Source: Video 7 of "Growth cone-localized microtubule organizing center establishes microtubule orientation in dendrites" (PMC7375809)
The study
The authors film the PVD sensory neuron in living, levamisole-immobilised C. elegans larvae while its primary dendrite grows out, and ask how dendritic microtubules acquire their orientation. They follow microtubule-associated proteins in normal animals and in motor protein mutants.

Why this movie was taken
It shows an unc-116(e2310) mutant, defective in kinesin-1, a motor that walks toward microtubule plus ends; Video 6 is its companion without the mutation. Green is endogenously tagged GIP-2::GFP, a core component of the gamma-tubulin ring complex, which nucleates microtubules. Magenta, labelled PVD, outlines the neuron, most likely with the mCherry membrane marker listed for this strain. Large green spots outside PVD can be unrelated gut granules. Single panel, with printed labels for the dendrite tip (arrowhead) and soma (arrow). Anterior is to the left in the paper's images. The printed clock runs from 0.0 to 239.2 s, about 0.8 s per distinct frame, although the methods give 200 ms intervals for such films. No scale bar is visible.

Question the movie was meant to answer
Where is GIP-2 in the mutant neuron during dendrite outgrowth, and how does its position behave over a few minutes?

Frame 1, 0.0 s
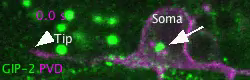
PVD is a sensory neuron growing its primary dendrite anteriorly from the soma. The mature dendrite's microtubules mostly have their minus ends out, away from the soma, so the growing cell must put microtubule nucleation in the right place. The gamma-tubulin ring complex, reported by GIP-2, templates new microtubules and can cap their minus ends. In normal PVD outgrowth, a cluster of it is known to sit near the advancing tip: microtubules growing back toward the soma are minus-end-out, while short ones growing into the tip offer kinesin-1 a plus-end-directed track forward. This unc-116 mutant tests whether the cluster's position depends on that motor.

Here the dendrite is short and thin, and its tip shows no distinct GIP-2 focus. The brightest GIP-2 signal within the PVD outline is instead a compact focus in the soma, beside small membrane-marker patches that may be internal membranes. That fits nucleating material left in the cell body without kinesin-1, though one frame cannot show whether it is stable, or active in nucleation. Weaker puncta lie along the dendrite base, some possibly outside the neuron. The large round spots beyond the outline are probably gut granules, including one close to the dendrite behind the tip that could be mistaken for a tip cluster.

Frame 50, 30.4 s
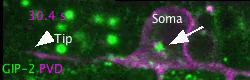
The mutant neuron keeps its main GIP-2 focus in the soma for the whole half minute. The focus changes outline slightly, briefly looking elongated and then more ragged, but it stays beside the same membrane-marker patches and never heads into the dendrite. This persistence weakens the idea of a chance snapshot of material in transit. A soma-retained complex could be anchored to internal membranes, perhaps endosomes that would normally carry it outward, though closeness alone does not show attachment, and nothing here reports whether it is nucleating microtubules.

No GIP-2 cluster appears at the dendrite tip. The tip's thin end reaches slightly farther at 30.4 s, but its visible end wavers between frames and the nearby granules change sharpness, so a small focus shift could explain this as well as growth. The weak puncta at the dendrite base flicker without clear directed travel. The large spot behind the tip stays with the other granules, supporting its reading as a gut granule.

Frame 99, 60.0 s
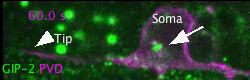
The mutant neuron still holds its nucleation material in the soma after a full minute. The GIP-2 focus shifts only slightly and becomes more compact than its ragged form at about 35 s, then elongates again by 60 s. Membrane-marker patches keep flanking it on opposite sides, so a shared internal membrane scaffold remains plausible, but the two signals could simply crowd the same region. A weaker punctum near the ventral edge of the soma fades by about 40 s without a visible track into the dendrite, so it may have left the focal plane or dispersed.

The dendrite's thin end now reaches farther anteriorly and stays there from about 45 s while the neighbouring gut granules hardly move. This strengthens the case for slight growth, though a focus change could still reveal more of the tip. No GIP-2 cluster accompanies it, so a small protrusion, perhaps actin-driven, may not need one locally.

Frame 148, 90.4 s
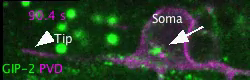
The mutant neuron repositions its nucleation material within the soma but does not export it. Mostly between about 64 and 72 s, the GIP-2 focus shifts anteriorly and ventrally by roughly a tenth of the soma's width, while the soma wall stays put. It loosens into lobes, then gathers into an elongated cluster that remains in its new place. It leaves the dorsal membrane-marker patch behind but stays beside the posterior-ventral one, so at most one of these links is tight. Without full kinesin-1 function, remaining motors or cytoplasmic jostling could produce such short displacements.

The thin dendrite end reaches farther still until about 76 s, then falls back, but only part of the way: at 90.4 s it lies about a fifth of the soma's width beyond its position at 0.0 s, while nearby gut granules have hardly moved. The new distal stretch also carries more membrane marker than at 60 s, so an extension that is filling in is more likely than pure fluctuation. No GIP-2 cluster lies in it. A weak punctum sits just ventral to the end from about 57 to 74 s, but it lies outside the PVD outline and does not move with the tip, so it probably belongs to neighbouring tissue.

From about 75 s a fine membrane-marked strand joins the anterior edge of the soma. Its soma end comes free at about 83 s, and the remaining segment slides anteriorly, away from the soma, by about a quarter of the soma's width by 90 s. That is the opposite of a filopodium retracting; membrane moving out along a thin process, or a fragment leaving the cell, would fit better. It carries no evident GIP-2.

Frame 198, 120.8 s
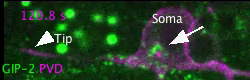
The mutant neuron still keeps its nucleation material in the soma at two minutes, but the cluster's internal organisation changes. GIP-2 is compact at about 95 s, becomes lobed and oblique by about 102 s, and at 120.8 s forms a dimmer, broken arc over the nearby membrane-marker patch. The patch now sits closer to the cluster than at 90 s. The focus therefore looks like several complexes held loosely together, perhaps on clustered vesicles, rather than one rigid body. They rearrange without any piece visibly leaving for the dendrite, and the cluster begins to ease back dorsally at the end of this interval. Some gut granules sharpen over the same period, so a slight focus change may contribute to the dimming; the arc may not mean that GIP-2 has been lost.

The dendrite tip wavers by less than a tenth of the soma's width and gains no GIP-2 cluster. It holds the ground it gained in the first minute without adding clearly to it.

The membrane segment anterior to the soma keeps moving outward and is lost at about 98 s, roughly half a soma width from the soma edge, after travelling that distance in about 16 s. It was therefore not drawn back into the cell body; it may have moved on along a process that is out of focus, or been shed.

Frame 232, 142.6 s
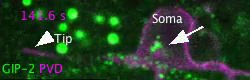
The mutant neuron keeps its nucleation material in the soma, and the cluster pulls itself back together. The broken GIP-2 arc of 120.8 s thickens into two or three bright lobes by about 131 s, so its earlier dimming was probably rearrangement or focus rather than loss of complexes. While it regathers it moves dorsally, and by 141.6 s it has undone nearly all of the ventral part of its shift near 70 s. It thus wanders within a small region beside the nucleus instead of progressing toward the dendrite. At 141.6 s a small separate punctum lies just dorsal to the oblique cluster, away from the dendrite; it is clear for about a second only, so it may be one GIP-2-bearing vesicle splitting off or one passing through focus. The flanking membrane-marker patch becomes hard to distinguish after about 131 s while GIP-2 stays bright, which weakens a fixed link between that patch and the cluster.

The dendrite tip gains no GIP-2 cluster. Its visible end shortens slightly by about 131 s, before most of the later shift in the gut granules, but stays well ahead of where it was at 0.0 s. The tip therefore fluctuates around a position already gained. Several granules sharpen meanwhile, so focus could contribute.

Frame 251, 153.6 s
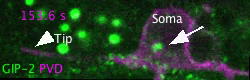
The mutant neuron keeps its nucleation material together in the soma. The oblique GIP-2 cluster contracts into a compact focus by about 144 s and stays that way until about 151 s, then looks somewhat dimmer and broader at 153.6 s without leaving its place. The small dorsal punctum is already gone by 144 s with no outward track, so it more likely rejoined the cluster or left focus than split off as a transported vesicle. Repeated loosening and regathering suggests complexes loosely tethered to a common site, perhaps by membranes or residual motors. Faint membrane marker is again visible just ventral to the focus from about 150 s, so an association remains possible but unproven.

The dendrite's thin end creeps anteriorly by up to a twentieth of the soma's width, while nearby gut granules drift slightly the other way. It now lies about a fifth of the soma's width ahead of its position at 0.0 s, so the tip has advanced modestly overall and fluctuates around that gain. No GIP-2 cluster accompanies the extension.

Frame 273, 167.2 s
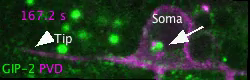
The mutant neuron still holds its nucleation material in the soma. The GIP-2 cluster stays in place as a slightly oblique, lobed body until about 165 s, then looks rounder at 167.2 s. That last change coincides with a focus shift: several gut granules dim together while the dendrite becomes traceable from the soma almost to its tip. The tip's slightly farther, faint reach is therefore not evidence of growth.

The new plane is informative. With the dendrite shaft in view, neither it nor the tip contains a GIP-2 cluster, so a cluster hidden out of focus is less likely. The weak puncta at the dendrite base largely disappear as the shaft sharpens, suggesting many lie outside PVD or at another depth. Membrane-marker patches reappear against the anterior and ventral sides of the focus. I earlier took the patch's disappearance as evidence against a fixed link, but defocus may explain it; association with internal membranes, possibly endosomes, remains plausible but unproven.

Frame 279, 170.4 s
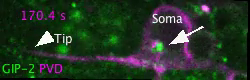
The mutant neuron keeps its nucleation material in the soma while the focal plane moves further through the tissue, which makes a useful depth test. The gut granules fade together, steeply by 168.0 s and again by 170.4 s, including the one behind the tip, yet the dendrite shaft stays sharp. That granule therefore most likely lies at a different depth from the dendrite and is not a tip GIP-2 cluster, as suspected from the start. The soma focus stays bright throughout, as expected for GIP-2 inside PVD.

The GIP-2 cluster looks lobed at about 168 s, then more compact, lengthening slightly toward the ventral side by 170.4 s. A membrane-marker patch stays against its anterior side as the plane changes, which modestly favours a shared internal membrane site over chance overlap, though attachment remains unproven.

No GIP-2 cluster appears in the shaft or tip. The tip's faintest end fades by 170.4 s, probably through defocus rather than retraction.

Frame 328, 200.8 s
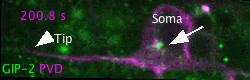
The mutant neuron still retains its main nucleation material in the soma at 200 s. The GIP-2 cluster trails a weak ventral lobe from about 175 s, stretches obliquely by 191 s, then becomes smaller and more compact by 200.8 s, with little net displacement. A membrane-marker patch stays against its anterior-dorsal side throughout and partly overlaps it. This strengthens the case for a shared site on internal membranes, although overlap in one plane does not prove attachment.

A weak GIP-2 punctum where the soma meets the dendrite holds its position from about 173 to 188 s, then fades without a visible track outward. A second brief flash appears at the dendrite base at 196.0 s, and fainter signal then lies farther out along the proximal shaft in later frames, almost half a soma width away by 200.8 s. This could be a small complex moving outward on residual motor activity, but it is barely above the noise and could equally be unrelated flickers. It is nowhere near the tip, which gains no cluster.

The large spot behind the tip has lost more than half of its signal with the change of plane, though less than the other granules, so it probably lies at an intermediate depth. Together with its position beside the shaft, outside the PVD outline, that still favours a granule.

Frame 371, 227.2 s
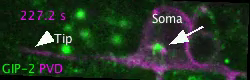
The mutant neuron still holds its nucleation material in the soma, and a late change of focal plane tests this again. Until about 222 s the GIP-2 cluster reshapes locally, from compact to elongated dorsoventrally by about 210-218 s, its centre shifting ventrally by less than a tenth of the soma's width. Membrane-marker patches lie on its anterior-dorsal side and, from about 209 s, its posterior side too. At 227.2 s the cluster looks broader and the clearest patch is posterior-ventral, so GIP-2 probably sits among several internal membranes at different depths rather than on the single anterior patch I emphasised; attachment remains unproven. The faint signal in the proximal shaft lingers in one place until about 206-209 s and then fades, without reaching the tip.

Between about 225 and 227 s the gut granules sharpen together while the middle of the dendrite dims, which marks a focus shift rather than a change in the neuron. The spot behind the tip brightens and shifts posteriorly with those granules while the soma cluster does not, as a gut granule should. The dendrite's distal end becomes clearer in this plane, still about a fifth of a soma width ahead of its position at 0.0 s, yet shows no GIP-2 cluster.

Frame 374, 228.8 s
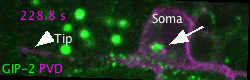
The mutant neuron shows no new transport of nucleation material in these 1.6 s; instead the focal plane moves further toward the gut granules, which brighten together while the middle of the dendrite fades. The GIP-2 cluster stays in the soma and flattens along the anterior-posterior axis, a change that may be only a different optical slice through a lobed group of complexes.

The weak puncta along the dendrite base and below the soma return as the shaft dims, the reverse of what happened near 167 s. This strengthens the view that many belong to another depth, probably neighbouring tissue, rather than being GIP-2 leaving the soma.

The membrane-marker patch posterior-ventral to the cluster briefly looks like a small ring at 228.0 s, as a vesicle or endosome would, though it is near the resolution limit. It stays beside GIP-2, without proving attachment. The dendrite's distal end remains visible and still has no GIP-2 cluster.

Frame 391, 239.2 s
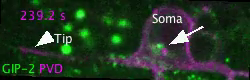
The mutant neuron ends the four-minute record with its nucleation material still in the soma. The GIP-2 cluster loosens by 232.8 s, tightens again by about 236-237.6 s, then dims and spreads at 239.2 s, leaving a small bright spot over weaker signal. The gut granules dim and recover on the same schedule, so focus probably explains much of this; some reshaping I earlier read as rearrangement may likewise be different slices through one lobed cluster. The posterior-ventral membrane-marker patch stays beside GIP-2, without proving attachment.

The distal dendrite is thin and clear at 239.2 s, with no GIP-2 cluster, and the puncta at its base weaken without moving outward. Its end lies about a fifth of the soma's width anterior to where it was at 0.0 s. The gut granules are again in view as they were then, so this is probably real growth, though small, and it happened without a cluster at the tip.

Persistent soma retention fits a need for kinesin-1 in delivering or holding the complex at the tip, directly or through microtubule organisation. Other work found mostly plus-end-out dendritic microtubules in unc-116(e2310), a partial loss of function, in DA9 and PHC neurons [PMC3591006], as a missing tip source might predict; this movie reports neither polarity nor nucleation.

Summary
In normal PVD outgrowth, gamma-tubulin complexes near the advancing tip are thought to seed minus-end-out microtubules, while kinesin-1 carries material along plus-end-out microtubules into the tip. This kinesin-1 mutant keeps its main GIP-2 cluster in the soma, beside the nucleus, from 0.0 to 239.2 s. The cluster shifts anteriorly and ventrally by about a tenth of the soma's width between 64 and 72 s, loosens into a broken arc at 120.8 s, then returns dorsally and regathers by about 144 s. It wanders locally and makes no progress into the dendrite. A change of focal plane at about 167-171 s, its reversal at 225-229 s and smaller focus changes up to the end probably account for some of the later reshaping. Membrane-marker patches usually flank the cluster, on changing sides.

The dendrite shows no distinct tip cluster. Its end advances by about a fifth of the soma's width, mostly between 30 and 50 s, and afterwards fluctuates around that position. Neither the soma nor the nearby gut granules move enough to explain this, and the end is still ahead at 239.2 s in a plane like the first, so modest growth is likely.

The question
In this mutant neuron, the main GIP-2 cluster sits in the soma and stays there, reshaping and making short local movements, while none is seen at the dendrite tip. The movie answers both parts clearly for this one cell. The 0.0, 90.4 and 153.6 s frames show persistence; 200.8 s shows the shaft in focus without a cluster, and 239.2 s shows a clear distal end also without one. The companion Video 6, without the mutation, shows the contrast: its GIP-2 cluster stays at the growth cone for the same four minutes. Small, dim or out-of-plane complexes could be missed; one faint signal that may move out along the proximal shaft at 196-201 s is too weak to count as transport. The wider inference that kinesin-1 positions the complex needs more neurons, and this movie shows neither nucleation nor microtubule polarity.

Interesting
1. GIP-2 lies beside membrane-marker patches through much of the movie (0.0, 90.4, 200.8, 239.2 s), one briefly ring-like at 228.0 s. The complex could be held on endosomes that kinesin-1 normally carries outward: in normal growing PVD dendrites GIP-2 puncta overlap RAB-11, and these vesicles are misplaced to the cell body in mutants of two minus-end-related proteins [PMC9714909]. A site beside the nucleus could also be Golgi, which holds gamma-tubulin in fly neuron somata [PMC7394546]. Confidence is moderate for proximity, low for attachment. Test: image GIP-2 with RAB-11 and Golgi markers in fast z-stacks, then disrupt those compartments.

2. The GIP-2 cluster loosens, shifts and returns without dispersing, suggesting several complexes held at a common site, perhaps by dynein or residual kinesin. The shift and return between 64 and 144 s happen with the soma wall fixed and before the large focus change, so they are better supported than the later reshaping. Confidence is moderate for the movement, low for its cause. Test: volumetric tracking, photobleaching of GIP-2, and acute dynein depletion.

3. The dendrite end extends in the first minute as a thin protrusion that then fills with membrane marker, without a visible GIP-2 cluster. Protrusion may be actin-driven and not need a local nucleation cluster. Separately, a thin membrane segment leaves the anterior edge of the soma at about 83 s and slides outward by half a soma width before it is lost at 98 s, so it is not a retracting filopodium. Confidence is moderate for both movements, low for their mechanism. Test: co-image actin and EB protein in z-stacks, measuring tip advance against soma and tissue landmarks over longer periods.

